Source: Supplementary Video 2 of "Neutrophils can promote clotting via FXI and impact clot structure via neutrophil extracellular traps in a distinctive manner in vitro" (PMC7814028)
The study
The authors work in vitro with neutrophils isolated from healthy human blood and with PLB-985 cells, a human myeloid leukaemia line treated with DMSO to make it neutrophil-like. They compare how cells, and neutrophil extracellular traps (NETs, extracellular material containing DNA and granular proteins), affect clot formation, structure and lysis.

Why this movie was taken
It accompanies the microscopy part, in which cells are given the stimulus PMA and their DNA is examined. The file has no descriptive caption, so it is unsure whether these are blood neutrophils or PLB-985 cells, and the PMA dose is not given. Blue is probably a DNA dye (DAPI in the paper's stills). The green label is not stated for the movie; in the fixed stills green is an antibody against citrullinated histone H3. Single small field, 96 by 90 pixels, 102 frames; no clock or scale bar is visible in the two frames checked, and the frame interval is not stated.

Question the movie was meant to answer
What, if anything, happens over time to the shape, extent and brightness of the blue and green signals in each cell?

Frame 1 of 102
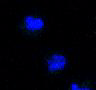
These are neutrophils or neutrophil-like PLB-985 cells, short-lived defenders that keep their chromatin tightly packed in a nucleus, usually lobed in mature blood neutrophils, and their proteases and myeloperoxidase in cytoplasmic granules. PMA bypasses surface receptors and activates protein kinase C directly. In other work, this drives NADPH oxidase to make reactive oxygen; elastase and myeloperoxidase then reach the nucleus, and histone cleavage, with PAD4 citrullination contributing to a debated degree, loosens the chromatin. The nucleus swells, its envelope fails, and DNA escapes when the plasma membrane ruptures. Such NETs can trap microbes but also give clots a scaffold, hence the study's interest. The movie tests whether these cells take that route.

For now the chromatin is still confined: the presumed DNA dye marks two compact, separate nuclei and part of a third at the field edge, with no strands or spreading cloud between them. The middle nucleus stains more weakly and unevenly than its upper neighbour, which might reflect looser chromatin, less dye uptake or focus; lobes cannot be resolved at this pixel size. The second label is barely detectable, at most a faint haze beside the nuclei, so this frame offers no clear sign of whatever it reports. Time since PMA is unknown.

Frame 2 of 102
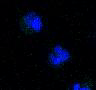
The neutrophils are still reshaping and moving their nuclei, which suggests living cells before any DNA release. The middle nucleus, a blurred block before, now reads as a curved, lobed body wrapped around a dim notch, so lobes can be partly resolved here after all, contrary to my first note. It has also shifted toward the upper cell by less than its own width while the other two barely moved, so stage drift does not explain it. Neutrophil nuclei are known to be pliable, with little lamin A, and actomyosin forces probably turn and bend this one as the cell crawls or changes shape; coarse first-frame compression could exaggerate the change.

The upper nucleus now has one bright lobe beside a dimmer part, more likely lobes tilting out of focus than chromatin loosening. A faint haze of the second label persists beside it, probably over cytoplasm, with no clear rise. DNA remains confined.

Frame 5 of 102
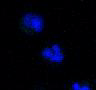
The middle neutrophil keeps crawling or changing shape, carrying its pliable nucleus along and rearranging the lobes. The lobes bunch into a cluster, close up briefly, then reopen as a notched V. The nucleus moves sideways by roughly a third of its width while its two neighbours stay in place, which again rules out stage drift and makes the earlier shape change less likely to be a compression artefact. One lobe now projects on the side it is moving toward, probably because cytoskeletal forces are pulling or squeezing the lobes past one another; without a visible cell outline, rotation within a stationary cell remains possible.

The lobes separate again after blurring together, so the brief filling-in was not lasting chromatin loosening. In other work, loss of lobes and nuclear swelling precede NET release; neither is established here. The upper nucleus keeps its bright and dim parts, and the faint second label beside it shows no sustained rise.

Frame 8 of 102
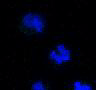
The middle neutrophil is still actively rearranging its nucleus, with its chromatin gathered into discrete lobes. The nucleus dips away from the upper cell, then returns and shifts sideways by about a third of its width, while its lobes change from a notched V through a U to about four knobs around a dim centre. This wandering path fits a cell probing or changing shape, or turning over, better than steady crawling. Such clear segmentation leans toward a mature blood neutrophil, though well-differentiated PLB-985 cells cannot be excluded.

A fourth nucleus appears at the lower field edge, faintly at first, then lost and finally bright, so another motile cell has probably moved into view.

The upper nucleus stays put, but its bright lobe dims toward the level of its other part. Early chromatin loosening could do this; a lobe tilting out of focus is as likely, since the outline has not clearly swollen. The second label stays a faint haze, and no DNA has escaped.

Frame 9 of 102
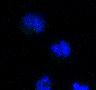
At least two of these neutrophils are still moving and deforming their nuclei, which argues that their cytoskeleton is working and NET release has not begun in them. The middle nucleus shifts toward the upper cell by about a quarter of its width, and its knobs bunch until the dim centre closes. Earlier bunching reversed, so this is probably lobes being squeezed together or turned end-on rather than lasting loss of segmentation.

The dimmer of the two edge nuclei advances into the field and sideways, revealing chromatin curved around a dim centre, so it too appears lobed or horseshoe-shaped. The upper nucleus and the other edge nucleus hardly move, so these cells are moving individually.

The upper nucleus has dimmed further, its lobes now nearly equal and its margin softer and perhaps slightly wider. Chromatin loosening is a growing possibility, but defocus would look similar. The second label remains a faint haze beside it, and no DNA strands or cloud appear.

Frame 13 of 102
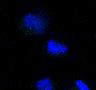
The upper cell is increasingly behaving like one whose chromatin is loosening, while its neighbours keep their chromatin packed and continue reshaping. Its nucleus stays in place while its peak DNA signal falls by about a fifth and its two lobes merge into a nearly even oval. A faint margin extends slightly farther on the side away from the second-label haze, yet the total DNA signal hardly changes. Bleaching or a lamp change shared by the field is therefore unlikely; the same DNA is being spread over a wider area. The fading has continued in one direction, unlike the middle nucleus's reversible bunching, so decondensation is probable. A cell rounding up out of focus would also spread light without losing it, and remains a rival.

The middle nucleus stretches into two lobes, reopens a notch, then becomes a wedge as it shifts toward the upper cell, confirming that its earlier closure was temporary. The dimmer edge nucleus advances briefly, then withdraws, suggesting back-and-forth movement rather than steady entry. The second label edges up by about a quarter over the spreading DNA but not over the middle nucleus; that is so faint that dye bleed-through could explain it. No DNA strands appear.

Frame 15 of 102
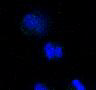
The upper cell continues along what is probably the decondensing path. Its nucleus stays in place while its outline goes from oval to rounder, because the dim margin broadens on the side away from the second-label haze. A slightly brighter core remains, so the chromatin is not yet uniform. A trace of the second label may now overlap the dim side, but it is no stronger than the compression noise, so it is not evidence of histone citrullination. A soft, rounded nucleus could still be a cell lifting out of focus.

The middle cell still has compact, mobile chromatin: its wedge separates again into two lobes with a cleft as the nucleus shifts sideways by about a fifth of its width. The dimmer edge nucleus almost leaves the field, then partly returns, and its bright neighbour slides sideways. These nuclei shift the same way overall, but at different moments and without the upper one, so independent movement fits better than stage drift. No DNA strands are visible.

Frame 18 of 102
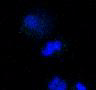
The upper cell's chromatin is probably still decondensing, unevenly. The side that held the dimmer lobe has thinned into a wide, faint haze spreading farther from the nucleus, while a small core on the opposite side no longer fades: it holds its peak brightness as the DNA around it drains away and its outline shrinks. One lobe may thus be staying packed while another unpacks. In other work, failure of the nuclear envelope lets chromatin mix with cytoplasm. That may be starting here, but a swollen nucleus still inside its envelope, or one partly out of focus, would look similar. The haze stays around the cell without strands, so release is not shown. The second label is mixed with it only as weak speckle, with no clear rise.

The neighbours remain mobile. The middle nucleus goes from two lobes to a block with a small knob, then stretches and shortens into a compact slanted bar. The dimmer edge nucleus slides sideways by roughly its own width, then advances into the field with a tapered end leading, so its earlier withdrawal was temporary. Its bright neighbour backs toward the edge.

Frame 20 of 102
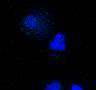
The middle neutrophil keeps its motility machinery working beside a cell that is probably losing its chromatin packing. Its slanted bar of chromatin shortens into a wedge, then a triangle with one corner pointing in the direction of travel, as it shifts by roughly a third to half its length. It stays about equally far from the upper nucleus's core, so it skirts that cell rather than approaching it. Cytoskeletal forces are probably turning and bunching the lobes; its strong staining argues against decondensation.

The upper nucleus has paused or slowed: the small core holds its place and brightness, and the haze beside it persists without clearly spreading or forming strands. This fits partly loosened chromatin still held around the cell, though defocus remains possible. The second label stays a trace along one margin.

Both edge nuclei slide sideways and pull back toward the field edge while the middle nucleus moves the opposite way, so the dimmer one's advance was again temporary.

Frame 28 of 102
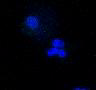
The middle neutrophil still has tightly packed, segmented chromatin, so it shows no sign of entering NET release. Its nucleus opens a side notch, fills into a block, then separates into three distinct lobes as it moves away from the upper cell by roughly a third of its length. The lobes are probably being spread or turned into view as the cell crawls; their clean return shows that the earlier wedge and triangle were rearrangements, not lost segmentation.

In the upper cell, chromatin loosening appears uneven. One rounded core persists and slowly brightens by about a tenth while the haze beside it becomes fainter and more diffuse, without strands. The two parts are thus diverging: the dilute DNA thins further while the core keeps a definite edge. Defocus of the whole cell is less convincing, although the core could be a lobe rising into focus or tightening, and weak cytoplasmic dye could contribute to the haze. The second label remains a faint rim on the core's margin, with no clear rise.

Both edge nuclei leave almost together, and one sliver later returns; the stationary upper core argues against whole-field drift.

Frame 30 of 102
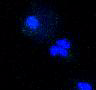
The upper cell probably still holds a compact chromatin core at the side of a much wider region of dilute DNA. Both become easier to see in the last frame, but the neighbouring nuclei and background speckle brighten with them, so a shared change in exposure or contrast is likelier than recondensation or a burst of release. The haze spans at least twice the core's width, without strands. It could be loosened chromatin still held in a swollen nucleus or mixed with cytoplasm, though cytoplasmic dye or blur remains possible. Because the whole field brightens, this frame cannot say whether the haze is still thinning. The second label's faint traces show no specific rise.

The middle neutrophil keeps its chromatin packed: its upper lobe swings sideways, briefly joins a lower lobe, then is separated from the pair by a cleft as the nucleus shifts by about a quarter of its width. The edge nucleus re-enters steadily from a sliver, so that cell is still motile too.

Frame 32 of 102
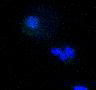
The middle neutrophil keeps packed, segmented chromatin and a working cytoskeleton. Its lobes first merge into an angular block, then reopen as three beads in an open V while the nucleus moves away from the upper cell by about a third of its width. The lobes probably hinge at the thin segments between them as the cell turns or crawls, so this merging was again temporary.

The upper core stays in place and has not unpacked further. It looks dimmer at the end only because the field-wide brightening has passed: its peak is no lower than just before that flash, and its haze and the middle nucleus fall back with it. The second label forms a more coherent faint crescent on one side of the core and stays above its earlier level, but the traces over the middle nucleus rise in about the same proportion. That points to a shared contrast or compression change rather than altered chromatin in this cell. The crescent's position beside the DNA suggests cytoplasm. No strands appear.

The edge nucleus advances slightly, then withdraws, again changing direction.

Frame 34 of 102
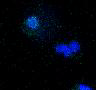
The upper cell still holds its compact chromatin core in place, and nothing yet shows that its chromatin or membrane has changed. The second label over the core almost drops out, then returns strongly with the crescent beside it, but the traces over the middle nucleus and the background speckle roughly double at the same moment. A change shared so evenly is likely to come from exposure or compression rather than from histone modification or a leaky membrane. The second label looks stronger here because this cell carries more of it to begin with, on its core and along one side. The wide DNA haze remains, without strands, so part of the chromatin is probably still dilute while one part stays packed.

The middle neutrophil skirts this cell by about a quarter of its nuclear length. One lobe lifts and the V partly fills in, probably more hinging of still-packed lobes as it crawls. The edge nucleus advances, then slips sideways and back, so that cell is still motile too.

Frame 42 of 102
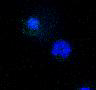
The upper cell's remaining chromatin is still tightly packed, and if anything becomes more distinct: its core brightens by nearly a fifth and sharpens slightly while the middle nucleus stays level. This could be a lobe condensing or rounding up, or moving into better focus; it is the opposite of unpacking. Its weak haze persists without strands. The second label over the core fades somewhat and then stays roughly level, while the faint crescent beside it persists. Similar traces lie beside the edge nucleus and the middle one, whose packed chromatin keeps moving. Cytoplasmic signal or autofluorescence is therefore at least as likely as altered histones or a leaky membrane.

The middle neutrophil still remodels its nucleus. The V deepens, fills into a block, then becomes a compact ring around a dim centre, with a notch now facing away from the upper cell instead of toward it. The nucleus also shifts slightly toward that cell, so its linked lobes have probably turned over or folded round as it crawls. The rounder outline is no larger overall, so it does not establish decondensation.

The edge nucleus advances, abruptly leaves, briefly returns and withdraws again, so that cell remains motile.

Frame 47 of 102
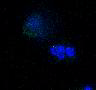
The upper cell's last compact chromatin is probably now unpacking. Its core's peak DNA signal falls by more than a third in a single frame step, then keeps falling to about half, while the core's width at half height grows by nearly half. The DNA is broadening into the dilute haze already around it, whose outer limit stays about the same. The middle nucleus stays bright and the second label holds level through the step, so lamp change, bleaching or defocus of the whole cell explains this poorly; unlike earlier dips it has not reversed. An abrupt loss of packing after a long hold would fit failure of the envelope around this lobe, with chromatin mixing into cytoplasm, but the envelope is not visible and this lobe tilting out of focus remains possible. No strands appear, so DNA is probably still held in the cell.

The second label brightens for one frame together with the background, then remains a crescent along one margin, mostly beside the DNA. That looks more like cytoplasm displaced by expanding chromatin than modified histones.

The middle neutrophil's ring opens into lobes, closes, then splits off one lobe across a narrow cleft, so its chromatin stays packed and pliable. The edge nucleus leaves and returns.

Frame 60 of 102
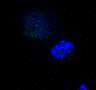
The upper cell's chromatin has probably finished losing its compact core and now fills the cell almost evenly. The dim core fades gradually into the surrounding haze, leaving a rounded, nearly uniform DNA signal whose outer limit barely moves. DNA spreading within a fixed boundary fits chromatin mixed through the cytoplasm and held by the plasma membrane, though a swollen intact nucleus or defocus could look similar. In other work, swelling chromatin fills the cell before the membrane ruptures; no strands or outward spread show rupture here. The second label flares once across noisy speckle that also covers the neighbours, then fades, leaving a weak marginal crescent and no sustained rise.

The middle neutrophil keeps its chromatin packed. Its lobes close together and separate again, then the outer lobe swings up toward the upper cell's side, tilting the nucleus while it largely stays in place, probably by hinging on its linkers. The edge nucleus advances, retreats, then returns displaced sideways, so that cell remains motile.

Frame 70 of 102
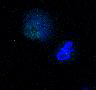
Something may have changed in the upper cell: its DNA signal and second label stay weak for most of this stretch, then step up rather than climb. The second label first gains together with the traces over the middle nucleus and the background speckle, so that part is probably a shared contrast change. In the last frame, both signals jump by nearly half in this cell, while the middle nucleus gains only about a tenth in brightness. Near-saturation hides some of the middle nucleus's gain, but it responded more during the earlier field-wide flash, so a shared gain change alone fits poorly. A membrane-impermeant DNA dye entering through a leaking plasma membrane could do this, and DAPI, which enters intact cells poorly, would brighten too; a cell moving into focus, or a gap between frames, could also. One frame cannot decide. The second label is strongest on the crescent's side but now overlaps DNA more, weakening my displaced-cytoplasm reading. The DNA still ends at a rounded limit without strands, so release is not shown.

The middle neutrophil's nucleus flattens, shows three knobs, splits into two lobes and narrows to a tilted wedge, so its packed chromatin stays pliable. The edge nucleus withdraws, leaving only a faint trace at the end.

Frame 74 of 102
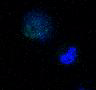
The upper cell keeps much of the second-label signal it gained in the last step, so that gain was not a one-frame flicker. Its DNA signal slips back by about a seventh and the second label by somewhat less, from which the balance between them barely changes. The shared decline could be bleaching, a settling focus or an exposure change; a dye steadily filling a leaky cell would be expected to hold or rise, so it gives the membrane-leak reading no support. The second label does not spread: it remains about twice as strong on the crescent's side as on the far side. Altered histones, granule proteins lying among the loosened chromatin, or a DNA-binding dye reaching it all remain possible, depending on what the label reports. The rounded limit has not widened and no strands appear, so DNA is probably still held in the cell.

The middle neutrophil's packed nucleus goes from wedge to notched block, then steps away from the upper cell by about a quarter of its length, mostly in the last step, so its motility persists. The edge nucleus nearly vanishes, then returns as a sliver.

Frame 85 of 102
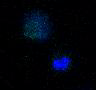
The upper cell is holding its loosened chromatin in place rather than releasing it. Its DNA signal stays a soft, nearly even disc with the same rounded limit and no strands, and the second label neither drops back nor clearly climbs further. The gain first seen around frame 70 has therefore lasted too long to be flicker. The label remains biased toward the old crescent's side, reaching inward across part of the DNA and fading on the far side. A membrane-impermeant DNA dye should by now follow the DNA more evenly, which weakens my leaky-membrane reading. Granule proteins or cytoplasm mixing unevenly with chromatin, or locally modified histones, fit better, though the label's identity is unknown.

The middle neutrophil's packed nucleus stretches into a slanted bar with one lobe projecting, pauses, then moves about half its length in the last few frames while shortening into a shallow-notched block. It passes around the upper cell and slightly away, so its motility persists. The edge nucleus returns twice as a sliver, then leaves.

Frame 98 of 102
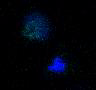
The upper cell has settled into a holding state: its chromatin is loosened but still retained. The DNA signal remains a soft disc with the same rounded limit and no strands, and the second label neither climbs nor fades beyond flicker. That label also keeps its bias toward the old crescent's side. Freely diffusing proteins should even out across a cell within seconds to minutes, so if the frames are at least several seconds apart, the lasting asymmetry favours bound or clustered material, such as remaining granules or locally modified histones. This weakens the idea of freely mixing cytoplasm from my last note.

The middle neutrophil still has packed, pliable chromatin. Its nucleus first shifts sideways by roughly a third of its length with a tapered lobe leading, then nearly stops while another lobe rises toward the upper cell. The leading lobe shortens and projects again, probably as cytoskeletal forces bend the nucleus. The edge nucleus enters abruptly, lingers as a sliver, then leaves, so that cell also remains motile.

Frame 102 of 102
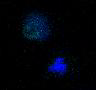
The upper cell ends the movie with its chromatin apparently loosened but unreleased. Its DNA signal remains a soft disc inside the same rounded limit, without strands, and the second label still favours the old crescent's side, changing only by flicker. Over the whole movie, a compact nucleus giving way to diffuse DNA, with a later, modest gain in the second label, fits the early part of NET formation. Membrane rupture is not shown, and another form of cell death or a persistent focus change cannot be excluded.

The middle neutrophil keeps its chromatin packed and bright. Its nucleus almost stops travelling, while the lobe toward the upper cell narrows at its base into a knob and the body beneath widens slightly, probably as lobes hinge on their linkers. The edge nucleus shows only a brief trace. The cells therefore differ in timing or responsiveness, although PMA exposure of each cannot be verified here.

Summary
PMA activates protein kinase C; in other work, the resulting oxidants and granule proteases help unpack neutrophil chromatin before the envelope and plasma membrane fail. Here only the upper cell appears to take that route; times are frame numbers because the interval is unknown. Its nucleus starts compact (frame 1), then softens into a dim oval by 13 with its total DNA signal almost unchanged, so the same DNA is spread wider. From about 18 one core separates from a wide, dilute DNA haze, and between about 22 and 42 it brightens by roughly half and sharpens, through focus, rotation or tightening. At 43 its peak falls by more than a third in one step; by 60 its width has more than doubled and DNA forms a nearly even disc, probably chromatin mixed with cytoplasm or a swollen nucleus. Both signals step up at 70; the DNA gain mostly fades by about 83, while the second label largely persists to 102. The DNA keeps a rounded limit that, if anything, draws in slightly, so release is not shown. The middle neutrophil keeps its chromatin packed throughout, bending and rearranging its lobes while it wanders and ends close to where it began. Edge cells also remain motile.

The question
The movie answers this partly. In the upper cell, the DNA signal goes from compact and bright to an oval, then a core with haze, then a broad, dim disc (frames 1, 13, 18 to 42, 60), with an upward step at 70. The brightening at 30 and 31 is field-wide. The second label begins as a weak haze beside the nucleus and drifts up faintly by about 20. Its later rises at 34 and 66 are largely shared with the neighbour and the background; the step at 70 is mostly specific to this cell and stays strongest on its original side. The middle nucleus stays bright and compact while changing shape, with only traces of the second label. Edge nuclei are seen too briefly to judge. In the study's companion movie, second label and DNA dye appear together from one frame to the next over an irregular sheet several times a nucleus's area, while neighbouring packed nuclei stay unlabelled. Nothing like that happens here. Low resolution, possible defocus, field-wide brightness changes and the unidentified label prevent a firm claim of NET formation.

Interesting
First, one part of the upper nucleus appears to unpack before the other: haze and compact core coexist from about 18 to 42, and the core then gives way abruptly at 43. Lobes might lose envelope integrity separately. Confidence is low to moderate, because a lobe could change focus; confocal stacks with lamin and DNA labels would test it.

Second, the upper cell pauses with DNA filling a rounded area from about 60 to 102. That fits the stage described in PMA-treated human neutrophils, where chromatin fills the cell about half an hour before the membrane ruptures [PMC6138659]. Its second label stays about twice as strong on one side, which could mean clustered granules or locally modified histones. I am fairly confident of the asymmetry, but not its cause. A longer recording, identifying the label, and elastase or citrullinated-histone staining would help.

Third, the upper cell barely moves while its neighbour stays motile and packed close by, skirting it. In other work elastase degrades F-actin and arrests the cell as decondensation begins [PMC4471680]; the upper cell is already still at frame 1, so the order is not shown here. Neighbours may differ in maturity, oxidant production or PMA response, and the changing cell does not visibly trigger its neighbour. The difference is clear, but this is one pair; tracking many cells with actin, oxidant and membrane-permeability reporters would test it.

